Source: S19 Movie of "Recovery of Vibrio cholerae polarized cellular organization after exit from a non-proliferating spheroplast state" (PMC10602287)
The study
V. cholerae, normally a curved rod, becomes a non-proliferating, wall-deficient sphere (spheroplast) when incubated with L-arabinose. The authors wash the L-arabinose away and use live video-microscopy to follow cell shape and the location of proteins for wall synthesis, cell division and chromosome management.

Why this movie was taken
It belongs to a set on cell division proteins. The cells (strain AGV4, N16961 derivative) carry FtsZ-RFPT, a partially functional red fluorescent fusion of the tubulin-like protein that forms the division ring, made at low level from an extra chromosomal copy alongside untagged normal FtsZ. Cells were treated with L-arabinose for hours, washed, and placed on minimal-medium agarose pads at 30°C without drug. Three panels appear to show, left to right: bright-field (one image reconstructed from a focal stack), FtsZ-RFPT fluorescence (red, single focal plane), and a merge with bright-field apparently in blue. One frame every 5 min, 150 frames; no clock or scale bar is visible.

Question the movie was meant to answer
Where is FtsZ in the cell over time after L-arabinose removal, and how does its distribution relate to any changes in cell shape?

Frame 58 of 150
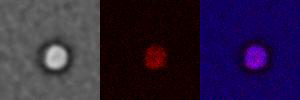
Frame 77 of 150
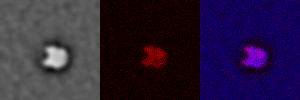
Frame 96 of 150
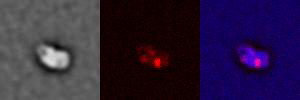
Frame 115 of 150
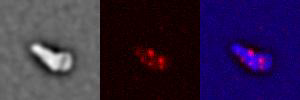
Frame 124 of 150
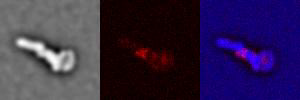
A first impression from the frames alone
The flanks draw in before FtsZ arrives, so existing curvature may seed the first lasting FtsZ site. At frames 73-77 the cytoplasm is concave at the main notch and also has slight waists on both adjacent flanks, each with a thickened dark zone outside it, giving a nearly square body. The lasting FtsZ focus appears later (about frame 85) and by frame 86 sits just inside the lower flank's dark zone. This qualifies the earlier reading that FtsZ marks this place before any envelope change: a mild pre-existing indentation may have recruited FtsZ. Inference: local geometry, a periplasmic enlargement or a gap between nucleoids could supply the placement cue a sphere lacks. The dark zone could be partly an optical halo.

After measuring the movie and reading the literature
Cell sides dent before the division protein gathers
In the one cell filmed with labelled FtsZ, a round cholera bacterium regaining its rod shape dented at the sides about an hour before this division protein visibly gathered near one dent; whether the dent drew it there is untested.

What is missing comes first. Only one FtsZ cell exists in the set (1 of 1), it has no membrane, DNA or Min label, and FtsZ was filmed in one focal plane. Whether a dent recruits FtsZ could not be tested.

What is seen: as this spheroplast recovers, its cytoplasm first forms a notch where the periplasmic excess is engulfed, then both neighbouring flanks draw in. The upper flank is concave from about frame 70; the lower is slight at 73-77 and secure from 78. The first lasting FtsZ focus appears at frame 85, 35-60 minutes after the lower dent. That frame is oddly exposed, but the focus persists afterwards. Bright-field outlines at three thresholds and a local deepening of the dark rim argue against pure halo; the fluorescence outline is too noisy to confirm it.

The step from order to cause is weak. The lower waist held no extra FtsZ before frame 85, and FtsZ followed curvature in 1 of 19 earlier frames. That test is itself insensitive, detecting only 3 of 11 frames with the focus. The focus took 1 of 3 clear dents, not the deepest, with 22% of the outline concave. In favour of recruitment, it arrived within 2 pixels of a dent. Focus and dent then moved together by about 5 pixels to a place that was convex until frame 84. FtsZ-associated constriction, or growth carrying both, explains this as well; the dent was already drifting at frame 84.

Other cells give partial support. Paired flank waists beside a notch occur in 2 of 5 other movies opened, one measured and one by eye. One ftsZ84 cell at the non-permissive temperature forms dents on several sides, though it is many-lobed and residual FtsZ activity was not checked. In one FtsI cell dents precede the neck foci, but an interior FtsI spot appears earlier, at frame 15, and FtsI joins after FtsZ (established knowledge), so this does not date FtsZ. A published PBP1a cell is square with drawn-in flanks. My inference is that the waist is a shoulder left by engulfment and wall growth.

The source pictures this order in Fig 3A and says reshaping needs no FtsZ, without discussing flank curvature as a cue. The nearest other result is FtsZ in deformed parts of regenerating E. coli protoplasts; FtsZ clusters in sculpted E. coli are insensitive to curvature. What remains new is a measured delay and a joint shift in one cell. Curvature seeding is possible, not shown.

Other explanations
1. Existing curvature recruits FtsZ (the reader's idea), about 0.2. For: right order; focus within 2 px of a dent; f78 correlation. Against: no FtsZ excess at the waist for 35-60 min; 2 of 3 dents, both at least as concave, did not take the lasting focus; 22% of the outline was concave; the settling site was convex until f84.

2. Nucleoid, Ter or Min cues place the focus, about 0.15. For: SeqA foci fall into two clusters in the notched, square S22 body (by eye); Ter is a Z-ring landmark in E. coli. Against: untested here, no DNA or Min label; the source says V. cholerae Ter cohesion is Z-ring independent.

3. FtsZ structure was present earlier but out of the single focal plane or below detection, about 0.1. For: onset within one frame, in the oddly exposed f85. Against: total signal is unchanged by f87 (49,535 versus 47,072 at f84) while the median falls from 95 to 86, and to 77 by f90, as if diffuse protein condensed. Not excluded.

4. Waists are only optical halo, about 0.05. Against: outline signs at three thresholds from f78 and local rim deepening. The noisy fluorescence outline does not settle it.

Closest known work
Nearest: PMC6463199 (opened): regenerating E. coli giant protoplasts; FtsZ-YFP not localised in spheres, ring-like in the 'deformed portion' of deformed ones, and aggregated in constrictions. Same: FtsZ sits where a recovering wall-deficient cell is deformed. Differs: species; no frame-by-frame order of dent and FtsZ in the passages read; authors suggest FtsZ takes part in deformation.

PMC10602287 (source, opened): same cell; order pictured in Fig 3A, FtsZ-independent reshaping stated.

Left as new: only the measured delay and the joint shift of focus and dent in one cell.

PMC6193997 (opened): FtsZ clusters in square and heart-shaped E. coli are insensitive to membrane curvature; about maintenance and dynamics, not first placement.
PMC5016829 (opened): FtsZ at midcell is not sufficient to deform the E. coli inner membrane; speaks against FtsZ alone moving the waist.
PMC3877235 (opened): curvature and DivIVA/MreB, not FtsZ.
PMC4125044 (opened): Ter as Z-ring landmark.
PMC4429545 (abstract only): Min and other placement systems.
Mycobacterial wave-trough division sites, recalled from memory, were not returned by two searches: an untested lead.

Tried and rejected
- Halo alone makes the waists: unlikely, from bright-field thresholds and local rim change. The fluorescence outline was tried as an independent check and is too noisy to decide.
- Frame 85 exposure jump makes the focus: rejected, it persists at normal exposure.
- Panel misregistration: about 0.6 px, too small.
- General FtsZ-concavity correlation before f85: significant in 1 of 19 frames; but significant in only 3 of 11 frames with the focus, so the test is weak.
- Waist exactly at the final site: rejected, about 5 px off.
- Threshold 165 after f90 dropped: the outline breaks into the cell (k -0.28 to -0.75).
- S21 FtsK as an ordering control: unusable, FtsK marks the engulfment front and extrusion sites independently of FtsZ.
- ftsZ84 as an exact match for the square body: rejected, it is many-lobed.

